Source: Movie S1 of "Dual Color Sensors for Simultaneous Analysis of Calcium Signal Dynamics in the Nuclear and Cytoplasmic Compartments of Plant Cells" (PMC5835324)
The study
The authors put single-fluorescent-protein calcium sensors (GECOs) into the nucleus and/or cytoplasm of root cells of Medicago truncatula and Arabidopsis, and test how well they report calcium during responses to microbial and abiotic stimuli.

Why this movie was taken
It tests the single nuclear sensor NR-GECO1 by direct confocal viewing. M. truncatula roots (genotype not given in the caption, presumably wild type) express R-GECO1 with a nuclear localization signal (red, brighter when calcium rises), overlaid on bright field (grey). Root hairs and epidermal cells are in view. The root was treated with 10^-9 M Nod factors, the signals of its symbiotic bacterium Sinorhizobium meliloti; when they were added relative to the clock is not stated. Single panel, 185 frames, about 5 s apart; printed clock (min:sec) runs from 00:00 to 15:20. Scale bar 20 µm.

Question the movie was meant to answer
How does the nuclear calcium signal behave over time in individual root hairs and epidermal cells exposed to Nod factors?

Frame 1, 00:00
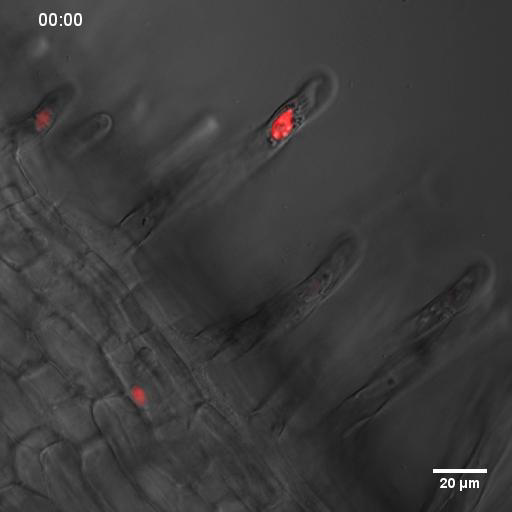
This legume root is equipped to recognise its nitrogen-fixing partner through its epidermal cells, several of which extend tubular root hairs here. From other work, Nod factors bind LysM receptor kinases at the hair surface, and a relay then makes channels in the nuclear envelope (DMI1, CNGC15) release calcium from the envelope and ER store. The pump MCA8 refills the store, so calcium spikes repeatedly, typically every minute or two, and the nuclear kinase CCaMK decodes the spikes to switch on symbiosis genes. NR-GECO1 brightens when nuclear calcium rises, so the movie tests whether each nucleus spikes and whether cells keep their own rhythm.

At clock zero the nuclei differ strongly. One long hair has a very bright nucleus a short way behind its tip, amid granular cytoplasm, the position expected of a growing hair; darker patches inside it are probably nucleolus. A short hair and a cell in the root body show intermediate signal, while the nuclei of two other long hairs are barely detectable. Neighbours are therefore probably at different phases of spiking, with the brightest near a peak. But a single-wavelength sensor also varies with expression and focus, so only changes over time in each nucleus can establish this.

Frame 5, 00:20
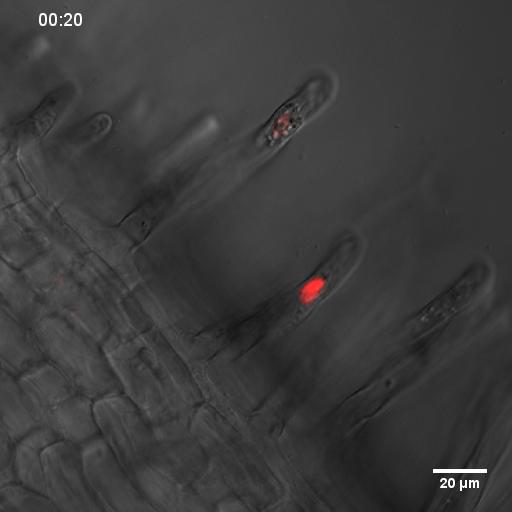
Nuclear calcium is firing as brief, separate pulses in individual cells, which supports the earlier guess that neighbours were at different phases. The first long hair's NR-GECO1 signal collapses between 00:00 and 00:05 and then stays low, while the hair's outline stays sharp, so calcium fell rather than the nucleus leaving focus. The short hair and root-body cell dim in the same 5 s. A second root-body nucleus lights up by 00:10 and is nearly dark again by 00:20. The middle hair is still faint at 00:15, then jumps to a very bright signal by 00:20.

A rise this abrupt fits nuclear-envelope channels opening together, probably reinforced by calcium itself; pumping and buffering would then clear the nucleus. The cooperative sensor probably exaggerates both edges. The third hair stays faint, so it is resting, unresponsive or poorly expressing. The patches I called nucleolus may partly be overlying cytoplasmic granules, which remain visible after dimming.

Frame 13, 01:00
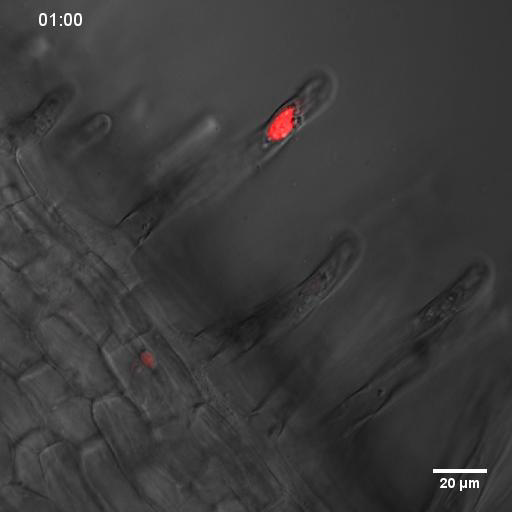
Nuclear calcium release is now repeating within one cell: the first long hair's nucleus sits near baseline through 00:55, then NR-GECO1 leaps to a very bright signal by 01:00, about 60 s after its previous pulse. One interval fits the expected spiking period but does not yet establish a rhythm. During the quiet minute, the pump has probably refilled the envelope store while the channels recovered.

The third hair also fires, bright at 00:35 and nearly dark by 00:45, so it was resting, not unresponsive or lacking sensor. The middle hair's signal fades over 5 to 15 s, whereas the first hair rises within one 5 s interval: release is abrupt and clearance slower.

Three nuclei in the root body also light up in turn, around 00:25, 00:40 and 00:55, interspersed with the hairs. No wave passes from neighbour to neighbour, so each cell probably runs its own oscillator under a shared Nod factor stimulus. The first hair's higher resting signal could reflect more sensor or better focus.

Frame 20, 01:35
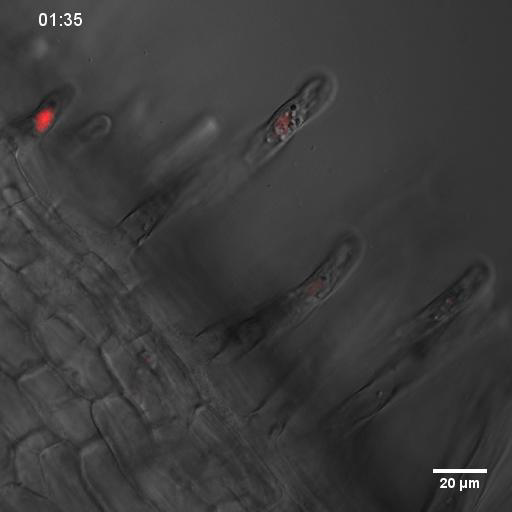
Neighbouring cells keep different intervals under the same Nod factor stimulus. The short hair's NR-GECO1 signal climbs from barely visible at 01:25 to bright at 01:30 and brighter still at 01:35, about 95 s after its initial high signal, whereas the first long hair's pulses were about 60 s apart. This supports separate oscillators, probably differing in how quickly each store refills or its channels recover, though each cell has supplied only one interval.

The first hair's nucleus loses most of its signal by 01:05, leaving a small residue, then rests through 01:35. Together with the short hair's stepwise rise, this corrects my rule of abrupt release and slower clearance: at 5 s sampling, either edge can be steep.

In the root body, one nucleus lights by 01:20 and a nearby one by 01:25, the latter nearly dark again by 01:30. A 5 s offset in one pair could be coincidence and does not show signal transfer. The middle hair brightens slightly at 01:35, possibly beginning a spike.

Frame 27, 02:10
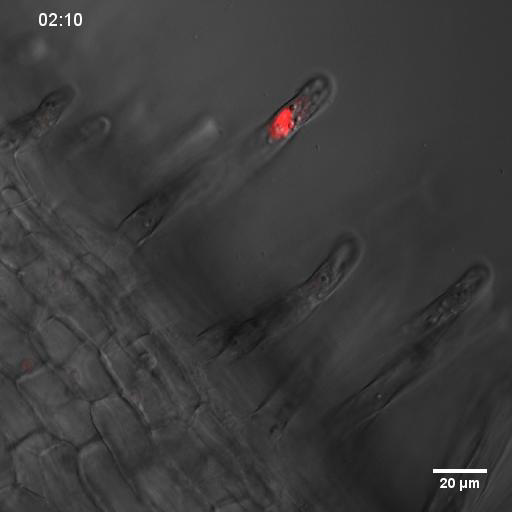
All four hairs have now repeated their nuclear calcium release, after waits of roughly 65 to 95 s. The first long hair fires by 02:05 and stays very bright at 02:10, about 65 s after its 01:00 pulse. Its two intervals, roughly 60 and 65 s, are the first sign of a steady rhythm. The middle hair spikes at 01:40, about 80 s after its last, so its faint 01:35 signal was indeed a rising edge. The third hair is already bright at 01:55, about 80 s after its 00:35 peak. Store refilling or channel recovery probably sets each period.

NR-GECO1 falls sharply in the middle and short hairs within 5 s of being bright, so clearance can be fast. In the root body, one nucleus fires at 01:40 and fades over 10 s, while two others are lit at 02:00 and 02:05. Only the dimmer of these remains visible at 02:10. Its weaker signal could reflect depth rather than less calcium.

At 02:10 the first hair also shows faint signal tipward of its nucleus, possibly a little sensor in the cytoplasm.

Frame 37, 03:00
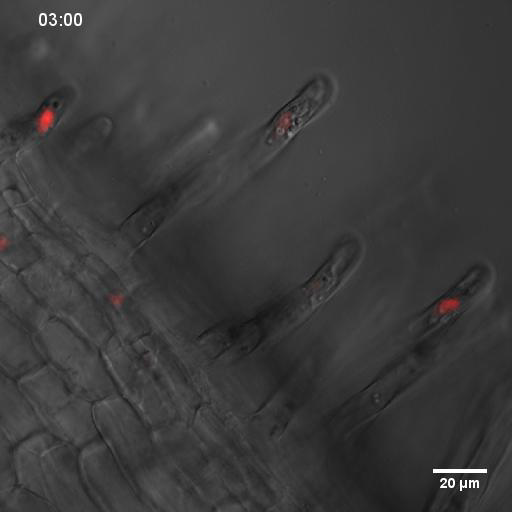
Each cell's calcium oscillator drifts in period rather than keeping strict time. The third hair's nucleus is nearly dark at 02:55 and bright by 03:00, about 65 s after its 01:55 pulse, against roughly 80 s for its previous interval. The short hair rises one 5 s step earlier, by 02:55, about 85 s after its last onset. These two hairs are not neighbours, and the hairs between them stay quiet, so the near match is probably chance. The middle hair is only faint 80 s after its 01:40 pulse, so its cycle may be lengthening too. Such jitter would be expected if each pulse starts from chance channel openings as the store refills.

The first hair falls somewhat below its usual residue from 02:20 to 02:50 and regains it at 02:55, exactly when the plane shifts slightly, so focus could explain that dip. Its tipward signal fades with the pulse, consistent with a little cytoplasmic sensor or scattered light.

In the root body, several nuclei are lit around 02:20, then almost all are quiet by 02:45. What appear to be two of these nuclei light again at 03:00, only about 40 to 45 s later, suggesting faster cycling there.

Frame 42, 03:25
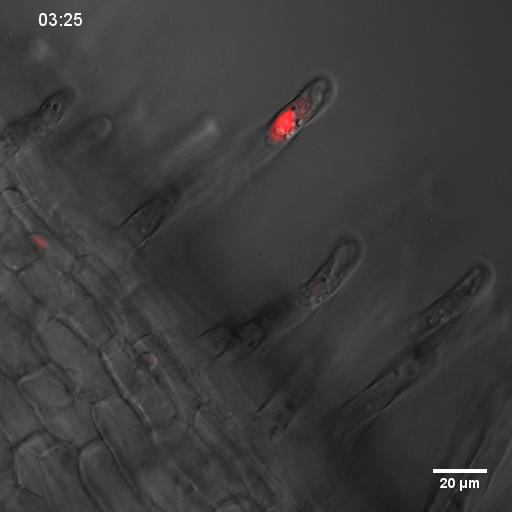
The first hair's oscillator fires again after a longer rest, so the jitter extends even to the cell that looked most regular. NR-GECO1 stays at its usual residue through 03:20, then jumps to a very bright signal by 03:25, about 80 s after the 02:05 pulse against 60 and 65 s before. The nucleus shows no visible ramp beforehand, which fits a threshold-like trigger: channels probably stay shut while the store refills, then open together. The faint tipward signal returns with this pulse, so it tracks the spike, though cytoplasmic sensor and scattered light both remain possible.

The short and third hairs lose most of their signal by 03:05 and are nearly dark by 03:10. The middle hair stays faint at least 105 s after its last spike, so its cycle has lengthened, and the glow at 03:00 was resting signal, not a rising edge.

The root-body nuclei also fade by 03:10; one different nucleus lights at 03:25, probably coincident with the hair by chance.

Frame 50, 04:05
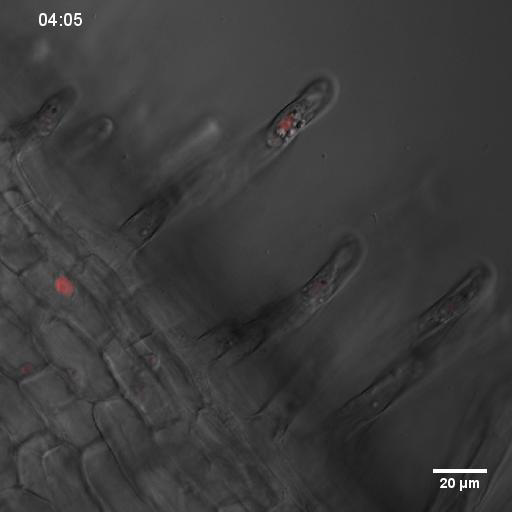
The middle hair releases nuclear calcium right after the first hair, and both clear fast. The middle hair's NR-GECO1 leaps from faint to very bright by 03:30, about 110 s after its previous pulse against 80 s before, loses most of its signal in 5 s and is almost invisible by 03:40. The first hair, still bright at 03:30, drops to a trace by 03:35, and its signal then creeps back up through 04:05. An undershoot below resting calcium, with pumping outrunning leak, is possible. But neither of the first hair's first two pulses was followed by such a dip, and part of the return coincides with a small change of plane at 03:55, so focus and shifting granules are the likelier cause. The first hair's resting residue is therefore a poor gauge of resting calcium.

These two hairs fired 5 s apart this time but about 25 s apart last time, which argues against locked coupling. The short and third hairs stay quiet about 65 s after firing. In the root body, one nucleus is bright at 03:50 and back to faint by 04:00, a small nucleus near the short hair's base flashes at 03:50, and a different one lights at 04:05, so spiking there remains staggered.

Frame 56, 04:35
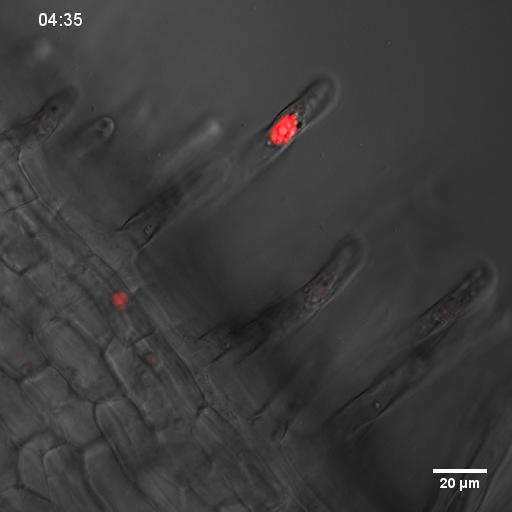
The short and third hairs release nuclear calcium within about 5 s of each other for the second time running. NR-GECO1 is faint in both at 04:10 and bright by 04:15, about 80 and 75 s after their last onsets. This repeat weakens my "chance" reading a little. Yet two independent oscillators that once coincide will stay close for a cycle if their periods are similar, and the first and middle hairs between them stay quiet, which argues against a signal passing along the root. The two nuclei also clear differently: the short hair is nearly dark by 04:25, while the third fades until about 04:30, perhaps reflecting slower pumping or buffering.

The first hair fires by 04:35, about 70 s after its last pulse. Its residue is nearly flat from 04:05 to 04:30, so a slow rise in nuclear calcium probably does not set the trigger; refilling of the store, which this sensor cannot see, remains a candidate. The middle hair rests 65 s after firing. Root-body nuclei fire at 04:10 and 04:35, still staggered.

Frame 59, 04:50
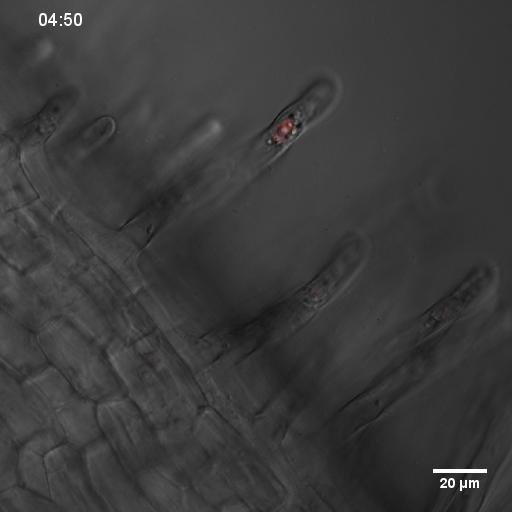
The first hair's nucleus ends its calcium pulse after a short plateau: NR-GECO1 is still very bright at 04:40, then collapses to a residue by 04:45. This cell was also bright in two successive frames in its previous two pulses, so pulse length looks steadier than the interval between pulses, although the 01:00 pulse was shorter. How long the channels stay open probably sets the length, while store refilling or chance reopening sets the wait. The brightest parts of the nucleus are at the display ceiling, which could flatten the top.

The residue holds from 04:45 to 04:50 without falling to the trace seen at 03:40, so a dip below rest does not follow every pulse. A round central spot persists through peak and rest, so it is probably a structure, perhaps the nucleolus, rather than local calcium.

The root-body nucleus instead fades stepwise and is gone by 04:45. By 04:50 almost every nucleus rests together, including the middle hair's, 80 s after its last spike; with staggered oscillators, such pauses can arise by chance.

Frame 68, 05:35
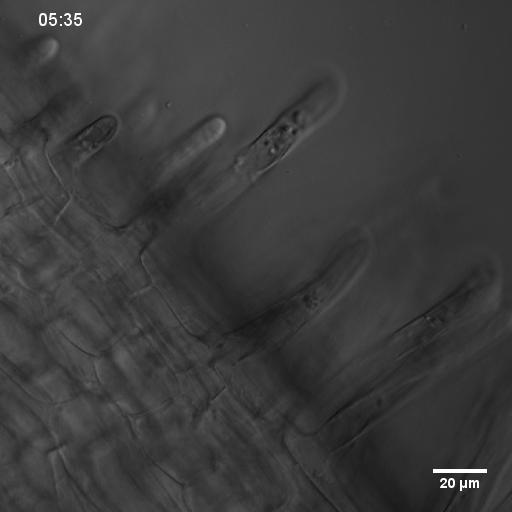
The middle hair releases nuclear calcium in a brief pulse before the view is lost. Its NR-GECO1 is at baseline at 05:10, bright at 05:15 and nearly gone at 05:20, about 105 s after the 03:30 pulse and close to its previous 110 s, so this cell keeps a slow but steady period. Two root-body nuclei about 60 µm apart then light together by 05:25 and stay lit at 05:30. The cells between them stay quiet, so separate oscillators coinciding is more likely than a signal passing along the root.

The third hair is quiet about 75 s after firing. The short hair's outline and faint resting signal fade from 04:50 as the adjacent short hair sharpens, so its silence may be loss of focus. The first hair's residue also dims from 05:00 to 05:30 as granules shift around the nucleus, so its resting signal reflects overlying cytoplasm and focus as much as calcium.

At 05:35 every signal disappears just as cell walls and granules change throughout the root and hairs: the focal plane has moved, so this is not synchronized calcium clearance.

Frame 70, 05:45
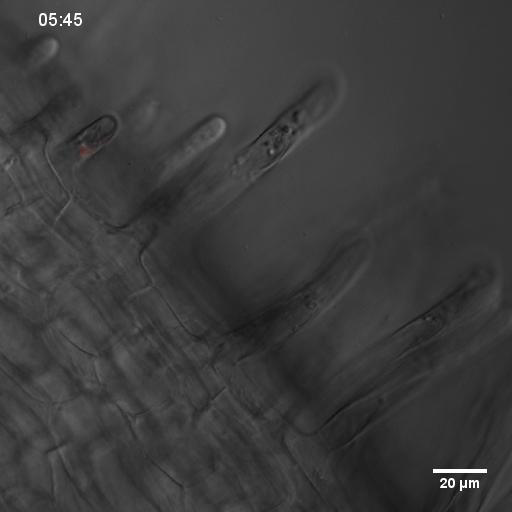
A second short hair, beside the one that fired earlier, probably shows a nuclear calcium rise of its own. This hair is now sharply in focus, while the first short hair is a blur. No NR-GECO1 signal is visible in it at 05:35 or 05:40, then a faint patch lights toward its base by 05:45. The plane is steady across those three frames, so a real rise is more likely than refocusing, although one frame of weak signal is thin evidence. A fainter trace runs along the flank toward the tip, possibly a little sensor in the cytoplasm. If it is a spike, yet another epidermal cell has an active oscillator, and nothing can be said about the first short hair's period.

The three long hairs show no nuclear signal, but even the first hair's usual residue is missing, so the plane misses or clips their nuclei and their silence does not show that they are resting. A tiny root-body signal at 05:40 is gone by 05:45, too weak to call a spike.

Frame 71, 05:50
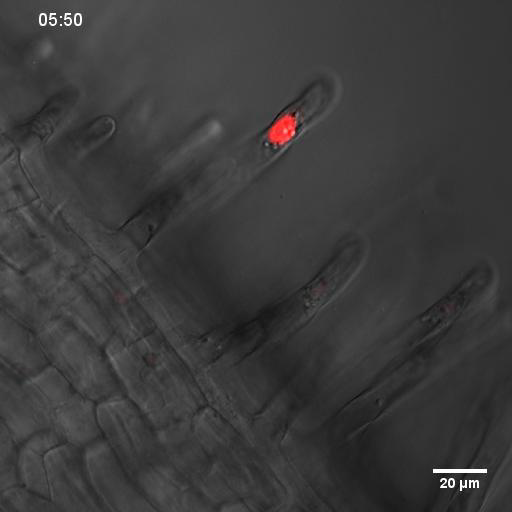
The first hair's nucleus is in another calcium pulse, so its oscillator kept running while the focal plane was displaced. NR-GECO1 is now very bright in the nucleus behind the tip, and the returning walls and granules show that the earlier plane is largely restored. The refocusing and the spike must be separated: this nucleus held only a dim residue at 05:30, so the brightness means calcium really rose, but the onset could lie anywhere from 05:35 to 05:50. That puts the interval at roughly 60 to 75 s, within this cell's range.

The second short hair's signal vanishes as its focus changes, so this is not evidence of clearance. The first short hair's outline partly returns without nuclear signal.

The middle and third hairs show only faint signal, as do two root-body nuclei. The middle hair fired only 35 s ago, so it is probably at rest; a brief spike elsewhere during the out-of-focus gap would have been missed.

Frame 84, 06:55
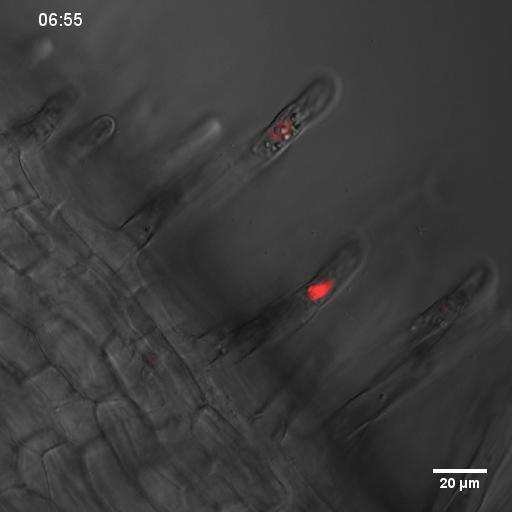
The middle hair releases nuclear calcium on schedule. NR-GECO1 is only a faint residue through 06:50, then very bright at 06:55, about 100 s after the 05:15 pulse and in line with its previous waits of 110 and 105 s. A cell with a longer period than its neighbours can thus keep that period for several cycles, probably because its channels recover or its store refills more slowly.

The third hair fires by 06:05 and is near baseline by 06:15, about 110 s after its 04:15 pulse, its longest recorded interval. The first short hair lights at 06:15, about 120 s after its last pulse. Both gaps span the loss of focus, so an unseen pulse cannot be excluded, though one would leave unusually short waits. The two hairs that fired together at 04:15 are now about 10 s apart, as expected of separate oscillators drifting slowly.

The first hair falls to residue by 06:00 and rests 65 s after firing. One root-body nucleus lights weakly at 06:00; the rest stay quiet, perhaps partly because the plane is not quite where it was.

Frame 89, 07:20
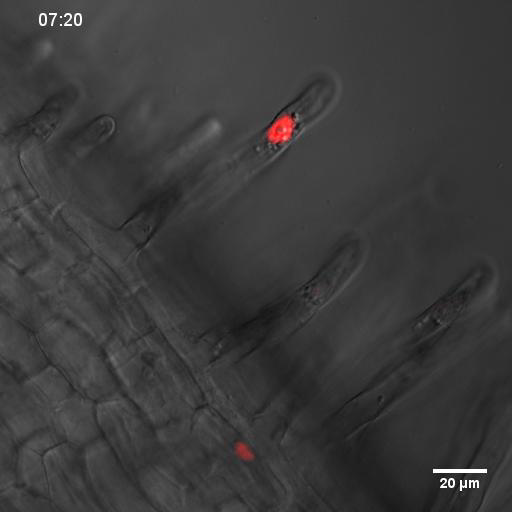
The first hair's calcium oscillator fires after what is probably its longest rest so far. Its nucleus shows only residue through 07:10, then NR-GECO1 is very bright at 07:15 and stronger and more even at 07:20. Because its last onset fell in the focus gap, the wait was about 85 to 100 s, against 60 to 80 s before; one longer wait does not yet show slowing. With no ramp leading up to it, the jump again fits a threshold-like opening of nuclear-envelope channels. A round, darker spot with a paler centre persists from rest into the peak, so it is probably the nucleolus excluding sensor, or an overlying granule.

The middle hair clears its calcium over about 10 s, from very bright at 06:55 through intermediate at 07:00 to faint at 07:05, as pumps and buffers outpace release. The short and third hairs rest 65 to 75 s after their onsets. A root-body nucleus, silent at 07:15, lights at 07:20, near the bases of quiet hairs, so firing remains cell by cell.

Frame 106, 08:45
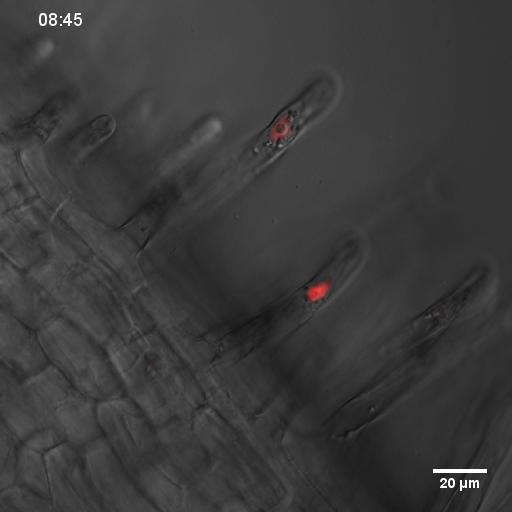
Every hair completes another calcium pulse in this interval except the first, which rests. The third hair brightens at 07:25, peaks at 07:30 and is near baseline by 07:35, about 85 s after its 06:05 onset. The short hair lights by 07:45 and is fading at 07:50, 90 s after its last onset. The middle hair's NR-GECO1 is barely detectable at 08:40 and very bright by 08:45, about 110 s after the 06:55 pulse and close to its usual wait. Each cell thus returns near its own characteristic period, the middle hair's being the longest, as expected if the speed of store refilling or channel recovery differs from cell to cell.

The first hair is down to residue by 07:25 and is still resting 90 s after firing.

One root-body nucleus fires at 07:35 and is dark by 07:45; later only a weak speck appears. In the first hair, residual sensor now surrounds a sharp, pale-centred ring, strengthening the nucleolus interpretation; the pale centre may be a nucleolar cavity.

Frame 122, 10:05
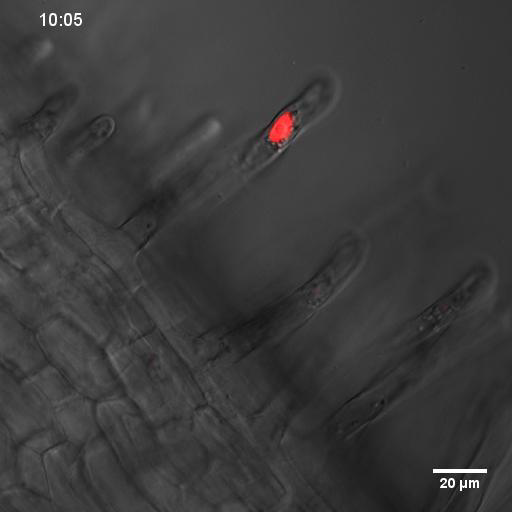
All four hairs are still firing, and the first hair fires twice in this interval. Its nucleus jumps from residue at 08:45 to a very bright NR-GECO1 signal at 08:50, about 95 s after the 07:15 onset, is back at residue by 09:00 and is very bright again at 10:05, 75 s later. Its wait therefore varies by tens of seconds from cycle to cycle without a lasting change, while each pulse stays strong: the store can supply a full release after either wait, so channel recovery or chance opening probably sets the moment.

The third hair is bright at 09:05 and 09:10 and near baseline by 09:15, about 100 s after its last onset. The short hair lights at 09:20 and is fading at 09:25, 95 s after its previous onset. The middle hair drops to near baseline in the 5 s after 08:45 and rests 80 s after firing.

Three root-body nuclei fire in turn, by 08:55, 09:05 and 09:25. The first is the weak speck of 08:45, which marked a real, dimly resting nucleus; the second lies about 25 µm away, too little to show a signal passing between them.

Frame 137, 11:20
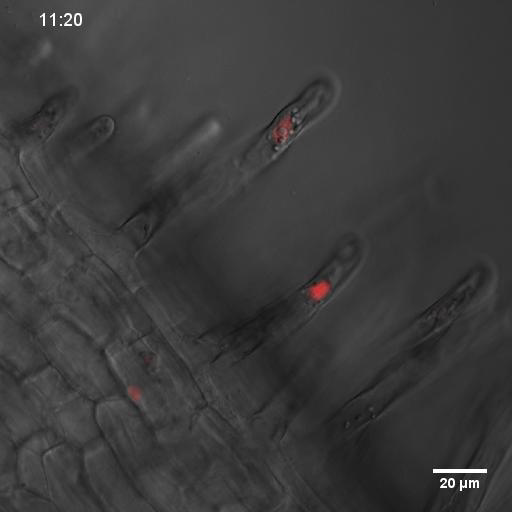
The middle hair releases nuclear calcium twice, with its shortest recorded wait in between. NR-GECO1 in its nucleus is at baseline at 10:05, very bright at 10:10, 85 s after the 08:45 pulse, and faint again by 10:20. It is bright once more at 11:15 and 11:20, only 65 s later, with a slight brightening at 11:10 as the rising edge. This cell had kept waits of about 100 to 110 s, so its period is not fixed; faster channel recovery or an early chance opening could shorten a cycle.

The third hair fires clearly at 10:35 and is near baseline by 10:45, about 90 s after its last onset. The short hair is bright at 11:00 and fading at 11:05, 100 s after its last, so both stay near their earlier periods. The first hair falls to residue by 10:15 and still rests 75 s after firing, with granules moving around its nucleus, so the cytoplasm remains active.

One root-body nucleus fires at 10:15 and is gone by 10:25, a second glows weakly at 10:55, and another, several cells away, lights at 11:15 and 11:20, so firing remains staggered.

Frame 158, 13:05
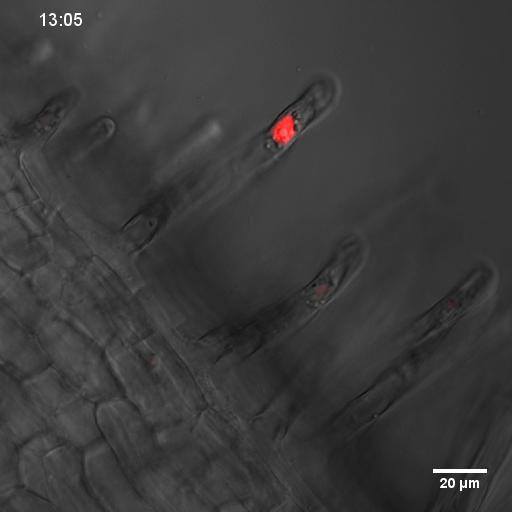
The first hair's calcium oscillator keeps an even beat: NR-GECO1 leaps from residue at 11:30 to a very bright pulse at 11:35 and 11:40, is back to residue by 11:45, and is very bright again at 13:05. These pulses come about 90 s apart, and 90 s after the 10:05 pulse. That is somewhat longer than the 60 to 70 s waits at the start, so a mild lengthening is possible, with weaker Nod factor signalling or light stress among the candidate causes.

The third hair fires at 12:10 and is near baseline by 12:20, about 95 s after its last. The short hair rises at 12:15 and peaks at 12:20, 75 s after its 11:00 pulse. Both stay close to their usual periods. The middle hair is down to a residue by 11:25, slightly stronger than before, and rests 110 s after its 11:15 onset while its cytoplasm near the tip rearranges, so the cell remains active.

In the root body, the nucleus lit at 11:20 fades as one about 13 µm away fires at 11:25. Their order and delay have differed before, so this is probably not transfer. Other nuclei fire at 11:45 and 12:45, still staggered.

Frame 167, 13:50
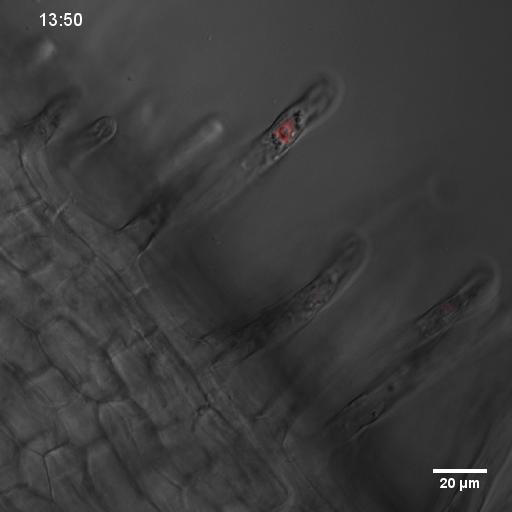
The third and middle hairs fire in turn as the first hair recovers, so each nucleus still runs its own oscillator late in the recording. The first hair's NR-GECO1 signal drops from very bright to near residue between 13:05 and 13:10. By 13:10 the third hair has brightened moderately, about 60 s after its 12:10 pulse and its shortest recorded interval, and it is faint again by 13:20. The middle hair is very bright by 13:30, intermediate at 13:35 and faint by 13:40. Its wait of about 135 s is its longest and follows its 65 s shortest, so the timing is irregular in this cell rather than drifting one way; chance channel opening on top of a recovery period could give this pattern.

One root-body nucleus is lit at 13:10 with the third hair, about 120 µm from it, and another at 13:25, 5 s before the middle hair and about 65 µm away. Chance overlap is likelier than signalling. By 13:50 walls and granules show a focal shift, so the first hair's residue and the near-absence elsewhere cannot be read as calcium.

